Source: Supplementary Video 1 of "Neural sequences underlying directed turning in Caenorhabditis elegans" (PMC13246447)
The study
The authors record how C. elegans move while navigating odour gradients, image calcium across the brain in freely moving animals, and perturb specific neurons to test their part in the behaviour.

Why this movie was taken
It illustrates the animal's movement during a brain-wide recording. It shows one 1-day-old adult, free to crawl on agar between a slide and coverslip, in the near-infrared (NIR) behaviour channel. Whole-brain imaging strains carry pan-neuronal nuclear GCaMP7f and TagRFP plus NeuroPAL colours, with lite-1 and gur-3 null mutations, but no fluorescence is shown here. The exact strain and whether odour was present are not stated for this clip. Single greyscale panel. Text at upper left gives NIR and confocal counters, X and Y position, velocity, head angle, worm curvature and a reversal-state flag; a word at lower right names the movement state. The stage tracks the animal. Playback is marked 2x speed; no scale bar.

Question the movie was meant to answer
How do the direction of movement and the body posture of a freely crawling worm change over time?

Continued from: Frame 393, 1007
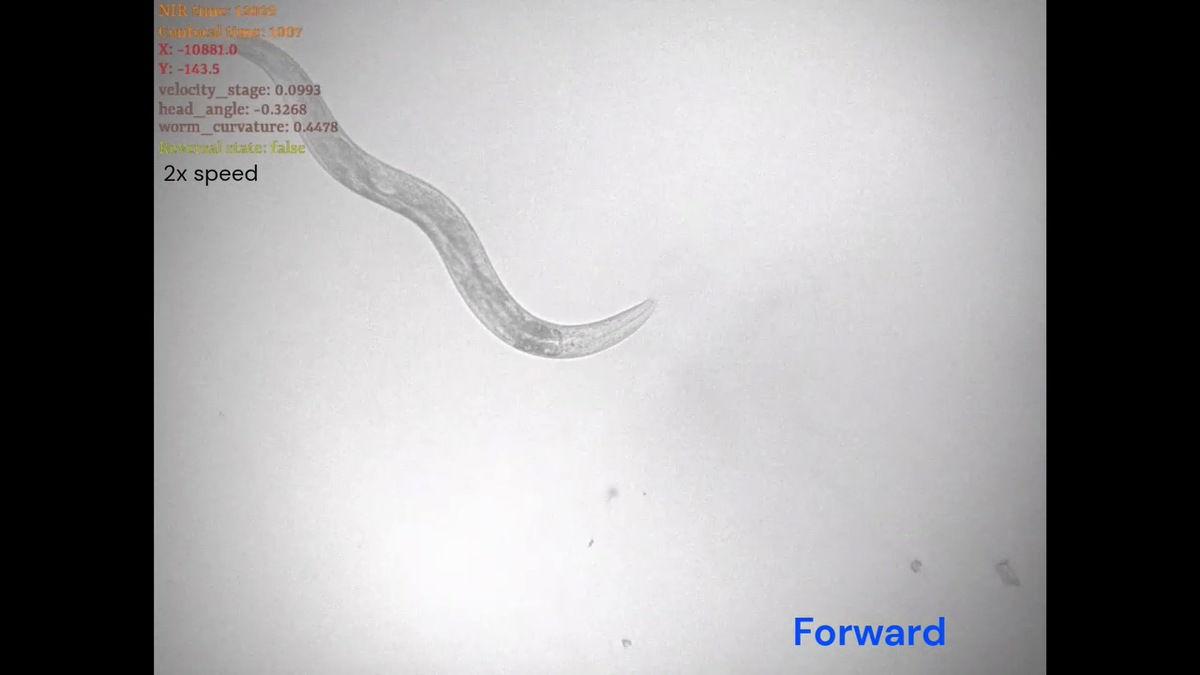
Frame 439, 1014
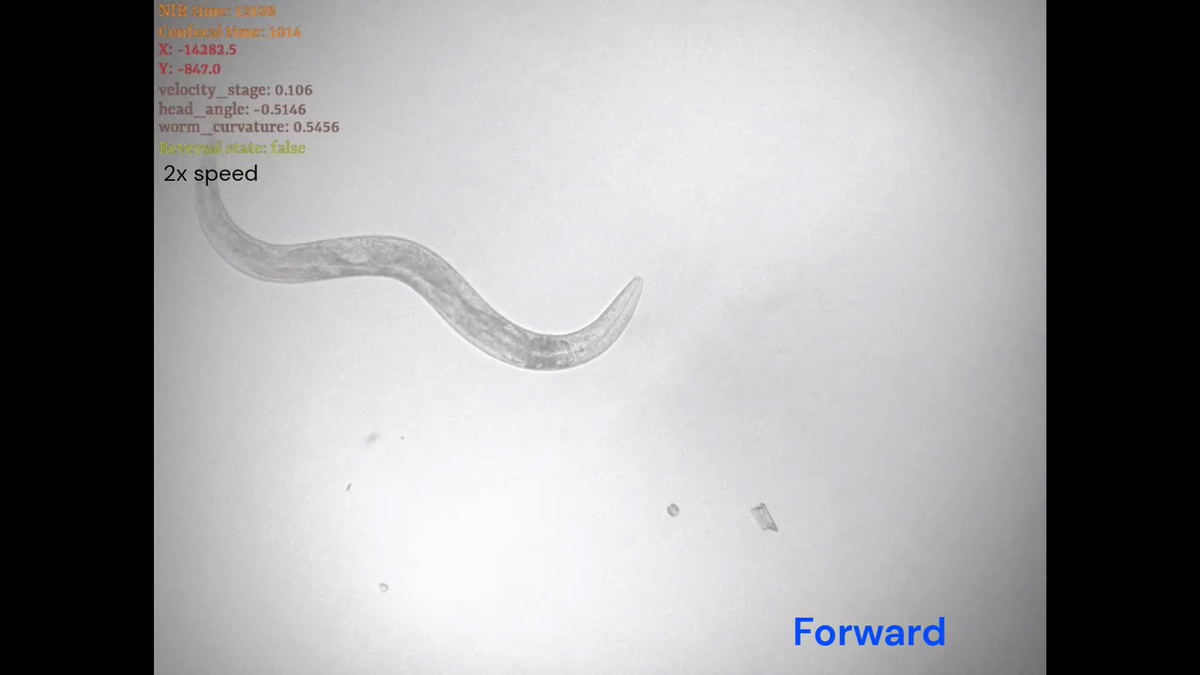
The worm completes a full undulation of its forward run, and its last steering swing is mostly, but not entirely, cancelled. The head first swings strongly to the opposite side (head angle −0.33 to +0.53), straightens, then swings back (−0.51). Its nose now points more steeply toward the side of the earlier sharp turn, and comparable parts of the wave are rotated modestly that way. The worm is thus bending its course gradually while it keeps crawling. Slightly unequal SMD or RMD drive to the two sides could produce this; elsewhere, such biased swings steer worms in odour gradients, but no cue is identified here.

Beside the agar particles, the counter-bend sits close to where the nose began, now in the trunk, while the clear oval structure slides through the older bend. The wave therefore still runs tailward with little slip, as B-type and AVB drive would produce. Velocity dips briefly to 0.081, then holds at 0.092–0.112. Curvature rises to 0.57 as the steering bend enters the trunk, falls to 0.34 and climbs again to 0.55 with the new bend. As yet, there is no sign of a reversal.

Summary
*C. elegans* crawls by alternating dorsal and ventral muscle contraction. The wave runs tailward for forward movement, in known circuitry through AVB and B-type motor neurons, and headward for reversal through AVA and A-type. No neural activity is shown, so these assignments are inferred. Times are confocal counter readings.

The worm ran forward from 951, slowed from 959, and made a deep head bend by 965. It then switched to reversal (by 966) instead of turning. Backing lasted through 983, with bends probably renewed at the tail and headward waves slipping little on the agar. The head sometimes departed from its old track. Between 982 and 987 the worm slowed almost to a stop, curled its head deeply and restarted forward (velocity positive at 984). This bend passed tailward as an omega-like loop (988), and the nose slid along the trunk and past the tail tip. By 997 the worm was running forward again. Swings became shallower by 1005, then grew on both sides while the course bent gradually to 1014.

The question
The movie answers this clearly for one animal and one sequence: forward, reverse, turn, forward. Frames 951 and 1014 show alternating bends during forward runs, with positive velocity. Frames 970 and 977 show similarly wavy postures during reversal, with negative velocity, so direction is set by which way the wave travels, not by posture alone. Frame 988 shows the distinctive posture, one deep bend recruiting most of the front body while the worm moves forward (curvature 1.62). That readout follows roughly the front two-thirds of the body and fails briefly during self-contact (990, 992). The turn left the worm heading nearly opposite to its first run, and later swings bent its course about 50 degrees farther the same way. The movie does not show what triggered the transitions, whether odour guided them, or which neurons acted.

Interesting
1. The head moved partly independently during reversal (975, 979–982), and its final curl began before forward motion returned (982–987). Turn preparation may start while backward drive persists. I am confident of the movement, less of its meaning. Elsewhere, SMD silencing spared head bending in reversals but prolonged them and removed large post-reversal turns (PMC7014571). Test: align head bending and SMD, RMD and RIV calcium to reversal end across many reversals, then silence each class.

2. The abandoned bend before the reversal (965, −0.79) and the turn (−1.24) share one side, and the course kept curving that way afterward. Single deep swings do not show a fixed bias, because the opposite swing at 1009 (+0.53) matched the one at 1014 (−0.51). A clear mid-body dome with striations reaching the body wall on the turn side may be the uterus and vulval region. If so, the turn was ventral, as is usual for omega turns after touch (PMC3614513); confidence is low. Test: score dorsal and ventral sides across many animals, with and without odour, and record SMD through the whole sequence.

3. Nose contact with the trunk (988–990) produced no reversal. The head usually slides along the body in an omega turn (PMC3614513), and in other work SAA, RIV or SMB suppress reversals evoked by gentle-touch neurons during turns (PMC10617738). That gate may cover nose touch too, or contact may have been too gentle. I am sure no reversal followed, unsure why. Test: deliver calibrated nose touch during turns and runs while imaging ASH, FLP and AVA, with and without SAA, RIV and SMB silenced.

